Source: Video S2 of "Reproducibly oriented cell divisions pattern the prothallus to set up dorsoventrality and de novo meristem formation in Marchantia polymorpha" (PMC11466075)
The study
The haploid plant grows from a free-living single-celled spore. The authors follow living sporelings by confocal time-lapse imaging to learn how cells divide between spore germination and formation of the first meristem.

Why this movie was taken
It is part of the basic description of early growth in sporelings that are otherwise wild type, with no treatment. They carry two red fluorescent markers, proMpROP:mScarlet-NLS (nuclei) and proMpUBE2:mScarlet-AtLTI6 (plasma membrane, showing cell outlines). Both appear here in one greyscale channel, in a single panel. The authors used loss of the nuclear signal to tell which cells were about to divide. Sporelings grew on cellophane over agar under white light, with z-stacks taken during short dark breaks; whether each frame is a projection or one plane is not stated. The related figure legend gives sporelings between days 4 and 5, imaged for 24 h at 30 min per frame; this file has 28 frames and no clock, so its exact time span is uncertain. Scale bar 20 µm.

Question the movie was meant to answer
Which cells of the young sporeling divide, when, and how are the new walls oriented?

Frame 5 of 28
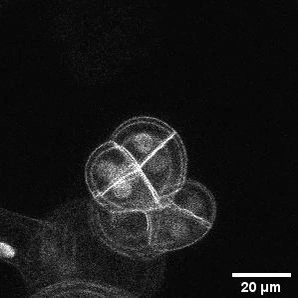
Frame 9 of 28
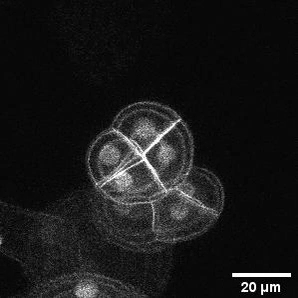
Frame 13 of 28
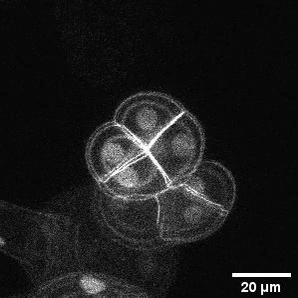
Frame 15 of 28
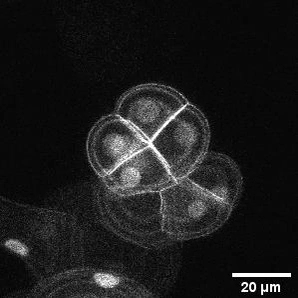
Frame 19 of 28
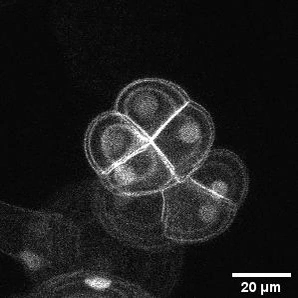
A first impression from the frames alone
Two neighbouring cells build walls opposite each other in the same interval, and the near four-way junction persists. Seen: both upper cells lack a partition in frame 3. In frame 4 both have equally faint partitions that span the cell and reach the older wall almost opposite each other. No offset large enough to resolve opens by frame 28. Established: dividing plant cells usually avoid inserting a wall opposite an existing junction, so four-way junctions are uncommon. Inference: either the two plates formed before either could act as an avoidance cue, or the neighbours shared a positional cue. The smaller pair's wall looks double and tilted in depth, so the match may be exact at only one depth.

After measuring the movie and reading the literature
Sister cells split together, walls meeting nearly opposite
In one young liverwort, two sister cells divided in the same frame interval and their new walls met the older wall between them about a micrometre apart, near its middle, leaving an almost four-way corner that lasted to the end of the movie.

The test this idea most needs, wall offset against division delay across many plates in full stacks, cannot be run from these files. What follows rests on one timed sister pair and a few other junctions.

A young Marchantia prothallus becomes a four-celled plate when two sister cells each divide once. In Video S2 neither sister has a partition in frame 3, and both have an equally faint one in frame 4. The new walls reach the older wall nearly opposite one another. Two fits give median offsets of 0.6 and 0.9 um, against a wall width of 1.3 um. However, the second fit exceeds that width in 9 of 25 frames, its sign is the same in 23 of 25, and the first fit drifts upward weakly (p=0.09). A true stagger near 1 um, perhaps opening slowly, is likely. 'Near four-way' is right; 'exactly four-way' is not shown.

Larger staggers are detectable. A third cell in the same movie, dividing beside an established wall end, placed its wall about 2-4 um away, and the plate centre in S5 is staggered by 2.4 um. Of four plate centres, three look near-aligned (one fitted well, one poorly, one by eye) and one does not. Both oblique pairs measured are near-aligned: S3 at 0.3-0.4 um, S5 at 0.8-0.9 um.

The simplest account is geometry. Near mirror halves of one cell, each cut across its middle, bring both walls to the midpoint of the shared wall; the junction lies at 0.46-0.53 of that wall in the one plate measured. Against a purely geometric account, the S5 centre is staggered and the unequal oblique divisions still align. The first reader's alternative is that the plates formed before either could act as an avoidance cue. The staggered third wall fits it, but the S3 pair, visibly one frame apart, aligns more tightly than the same-interval S2 pair. Cause is therefore untested; microtubules were not imaged.

The source paper contains the event: two transverse divisions giving four equal cells, drawn as a cross in Figure 1F', and later oblique divisions described as synchronized and aligned. In the passages read it neither measures the offset nor discusses four-way junctions. Searches found no other paper on this in liverwort sporelings, with limited coverage.

What remains is a modest, mostly expected observation and a question for a larger sample: does the stagger between neighbouring walls grow with the delay between divisions?

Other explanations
(a) Two very close three-way junctions, partly hidden by merged depths. For: same-signed offset in 23 of 25 frames, 9 of 25 above one wall width, doubled left wall and concentric outlines. Against: staggers of 2-4 um are plain with the same fit. About 50%; compatible with the geometric account. Wholly false near-alignment: under 10%.
(b) Simultaneity removes the avoidance cue. For: third S2 cell, dividing beside an established wall end, is staggered (1 of 1). Against: the S3 pair, one frame apart, is aligned more tightly (0.3-0.4 um) than the same-interval S2 pair (0.6-0.9 um), though the second cell may already have been committed; S5 timing is unknown; the third cell also differs in shape and position. About 15-20%.
(c) Shared positional cue between neighbours. For: 2 of 2 oblique pairs aligned. Against: not needed at a midpoint; S5 centre is staggered; no microtubule data. About 20%.
(d) Second wall guided to the first wall's end. For: S3 one-frame lag. Against: in S2 both are equally faint on first appearance. About 7%.
(e) Staggered walls pulled together by growth. Against: closest in frames 4-5; any trend is toward opening. Under 5%.

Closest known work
Nearest: PMC11466075 (source, opened in part): same plate and oblique divisions, drawn as a cross; what is left is the measured offset, the same-interval timing of one pair, and the contrast with one staggered third wall. PMC10576037 (opened, passages): junction angles between new and old walls in Marchantia gemmae; not opposed walls or timing. PMC10095805 (opened, passages): suggested division synchrony in Arabidopsis embryos; no junction offset. PMC13539979 and PMC4813286 (opened by keyword): nothing useful on four-way junctions. A search worded for the classic four-way-avoidance work did not return it, so that rule rests on established knowledge.

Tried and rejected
Tests the delay claim needs and that cannot be run here: offset at each depth from the original stacks, offset against division delay in many plates, and microtubule imaging. Failed: nuclear peak intensity to order the two mitoses (boxes dominated by the bright wall). Unreliable: automatic tracking in frames 4 and 14, refitted in a check. The third-cell fit and hand readings differ, so both are given. The S4 fit is poor because its new walls are faint. S1 views overlap too much for a plate junction. Ten searches found no report of four-way junctions in liverwort sporelings; coverage is limited.

